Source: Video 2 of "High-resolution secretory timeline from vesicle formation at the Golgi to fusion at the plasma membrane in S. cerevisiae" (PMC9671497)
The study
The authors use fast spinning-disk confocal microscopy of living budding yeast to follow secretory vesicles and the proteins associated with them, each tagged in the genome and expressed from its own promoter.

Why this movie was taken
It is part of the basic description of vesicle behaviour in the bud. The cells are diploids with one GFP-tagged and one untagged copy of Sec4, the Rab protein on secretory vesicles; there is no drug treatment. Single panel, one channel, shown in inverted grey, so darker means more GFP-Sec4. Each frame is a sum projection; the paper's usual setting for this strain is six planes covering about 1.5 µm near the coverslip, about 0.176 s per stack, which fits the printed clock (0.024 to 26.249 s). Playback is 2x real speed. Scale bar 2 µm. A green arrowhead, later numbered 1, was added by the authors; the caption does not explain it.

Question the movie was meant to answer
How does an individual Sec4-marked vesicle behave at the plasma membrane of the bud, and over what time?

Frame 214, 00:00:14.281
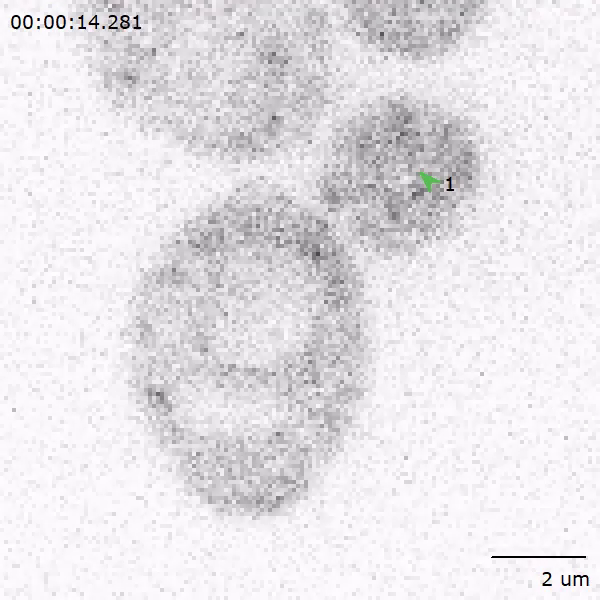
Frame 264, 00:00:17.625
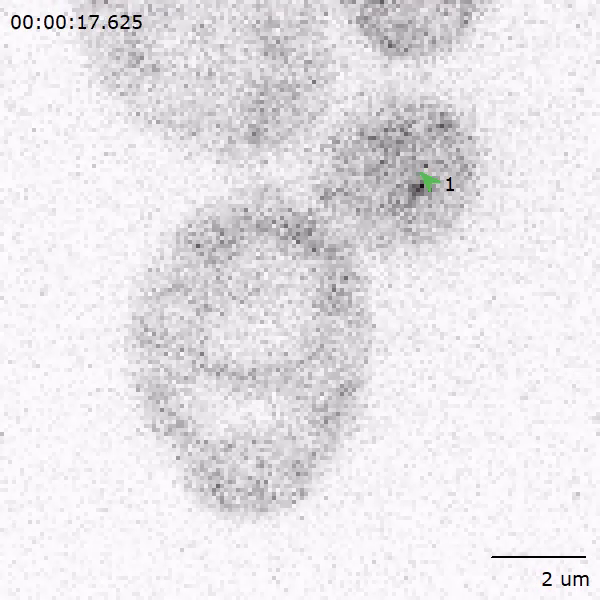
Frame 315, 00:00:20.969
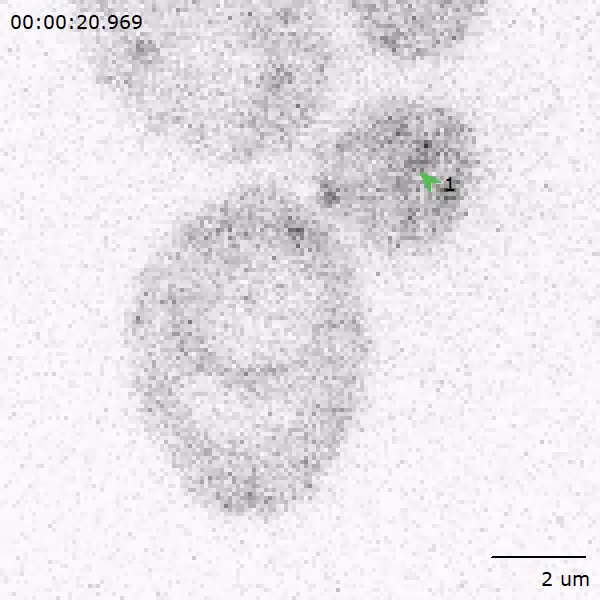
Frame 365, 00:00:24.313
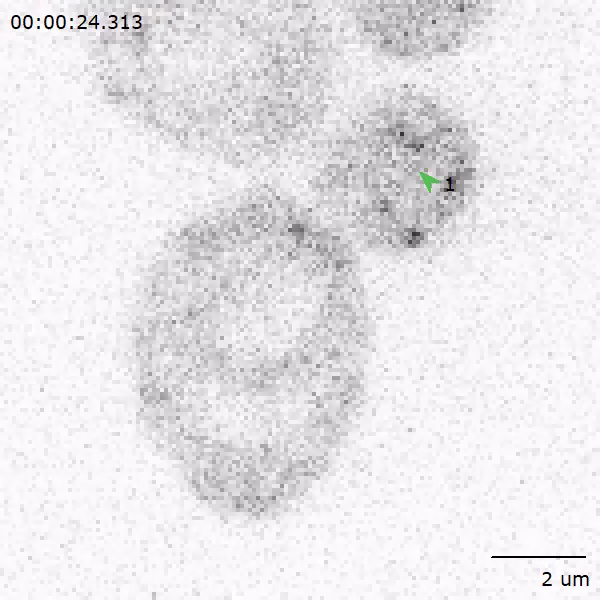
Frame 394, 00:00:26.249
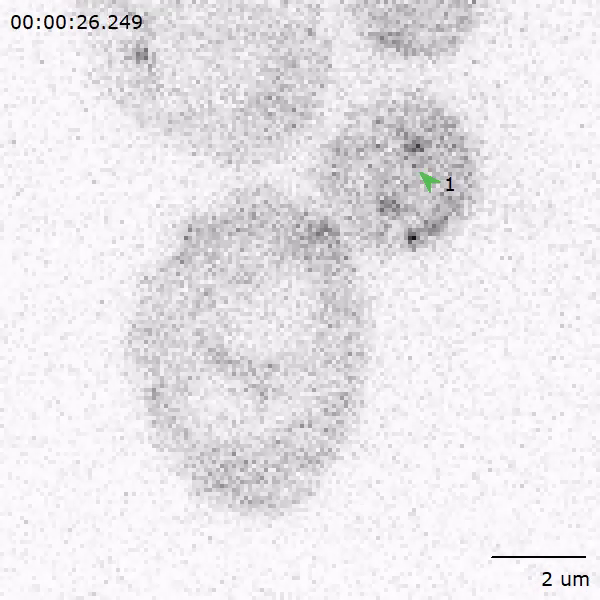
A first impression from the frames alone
A Sec4 punctum parks at the bud base for about 5 s, runs to the flank at about 3 µm/s and stops again. Seen: the punctum keeps one place from about 16.7 to 21.673 s, appears farther along one line in successive stacks, and reaches the flank cortex by 22.201 s, about 1.6 µm away. It stays there to the end. Known: Myo2 carries Sec4 vesicles along actin cables. Inference: the pause lasts about as long as the two putative tethered stays but ends in departure, so stillness does not identify tethering. There may be a holding step inside the neck, such as capture at septins, waiting for a cable or motor engagement, or a late Golgi element releasing one vesicle. The spot looks stronger at the flank than at the base, so it may have met another vesicle there.

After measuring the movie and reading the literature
Vesicle spot waits near bud neck, then moves
In one event in one yeast bud, a spot marked by the vesicle protein Sec4 sat almost still near the bud neck for about five seconds, then a spot crossed from there to the side of the bud at motor speed and stopped; it is probably, but not certainly, the same vesicle.

Near the end of this movie a small Sec4 spot waits at the base of the bud, and a spot then runs from there to the flank. This is one event in one cell: of four dwells in this bud that ended before the movie did, one ended in a run, and one of the others cannot be judged beneath the authors' arrow. I found no clean repeat in two comparable movies: none among 14 dwell ends inspected in Video 3, and in Video 1 only a larger Sec4 body that lingered at the neck and then dispersed.

What is seen is clear. After reducing the file to 150 true stacks, the base spot stayed 5.1 s, its position scattering by 31-36 nm without cell drift. Its signal then fell from 703 to 116 in one stack. In that stack a spot lay 0.45 um further into the bud; the next steps were 0.62 and 0.59 um, or 2.5-3.5 um/s overall. It stopped 1.87 um away and stayed 3.9 s, until the movie ended, so its fate is unknown. The first reader's timing, speed and distance hold.

The evidence against one unchanged vesicle is brightness: 947 +/- 179 at the base, then 1311, 1559 and 1855 in the run. Movement in depth could explain this, but a sum projection cannot test it. A brighter vesicle arriving just as the first faded remains possible. I put the same-object reading at about 65% and this swap at about 20%. A meeting at the flank is not shown, since most brightening came earlier, though a brief signal there at 21.50 s keeps it open.

Motor, cable and cause of the pause are untested. The speed fits the average of 3 um/s that the paper quotes for Myo2, but only Sec4 is labelled. A failed tether, a wait for a track or motor, and capture at the neck all fit. A fainter signal from about 14.1 s may mean a longer stay.

The paper uses this movie for another vesicle (Figure 2D). It says 3D viewing was used to rule out abortive tethering, and it chose events backwards from disappearance, with the stop at the fusion site. The warning that stillness is not tethering is therefore reasonable but already built into the method; this event gives no reason to doubt the 5 s average. Of the papers opened, the source is nearest. What is left as new is one example of a neck-side pause followed by a run, not a demonstrated holding step.

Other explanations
(1) Swap: base vesicle fused or faded at about 21.7 s while another, brighter one came through the neck and ran past; about 20%. For: brightness step and origin beside the neck. Against: the site empties and the runner appears in the same stack, close by. At about 22 entries per minute, an entry in a two-stack window has chance about 0.13, perhaps 0.05 at the right depth and place (inference, before weighing brightness, which favours this rival).
(2) Small late-Golgi body that moved or released a vesicle; about 10%. For: a large Sec4 body near the bud base for 9.0 s early in this movie and one at the neck in Video 1. Against: compact spot (fitted sigma mostly 0.9-1.9 px) and no residue. No Sec7 channel, so untested.
(3) Merger with a second vesicle at the flank: the one-stack 722 signal at 21.50 s allows it, but most brightening precedes arrival. Not shown.
(4) Drift, repeated frames, bleaching: rejected. Remaining about 5%: other.

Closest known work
Nearest opened: PMC9671497 (source; main sections read): abortive tethering recognised, Myo2 about 3 um/s, 5 s tethering. Left as new: one worked example of a roughly 5 s stop beside the neck followed by a run.
PMC7900418 (Bil2; passages around search terms): GFP-Sec4 vesicles tracked in the mother to the neck; reviews Bnr1 and Hof1 anchored at the neck. Differs: mother only, no release from the bud base in the passages read.
PMC4833314 (fission yeast; passages): myosin-V delivery, docking about 9 s (centre) and 27 s (rim); different organism, no stop-then-run in the passages read.
PMC6277416 (mammalian exocyst; only the opening and abstract came back): exocyst departure around fusion; my terms for aborted docking found nothing relevant.
Titles and abstract openings only: PMC12578440 (septins and exocyst, fission yeast; a lead for neck capture), PMC6209431 (myosin V as a synaptic vesicle tether; vesicles shuttle between pools).

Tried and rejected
Cell drift (at most 0.1 px), repeated frames (collapsed to 150 stacks), slow bleaching in place (site empties in a step), lasting residue at the base (none). A first peak search strayed into the mother edge and was replaced by a fixed aperture and local fit. In Video 3 my first box covered only part of the bud and was corrected; its dwell lengths assume a nominal 0.176 s. Video 1 is a 3D rendering with overlaid arrows, read only qualitatively. My earlier statement that the reader's distance was low was wrong: about 1.65 um by 22.20 s matches.

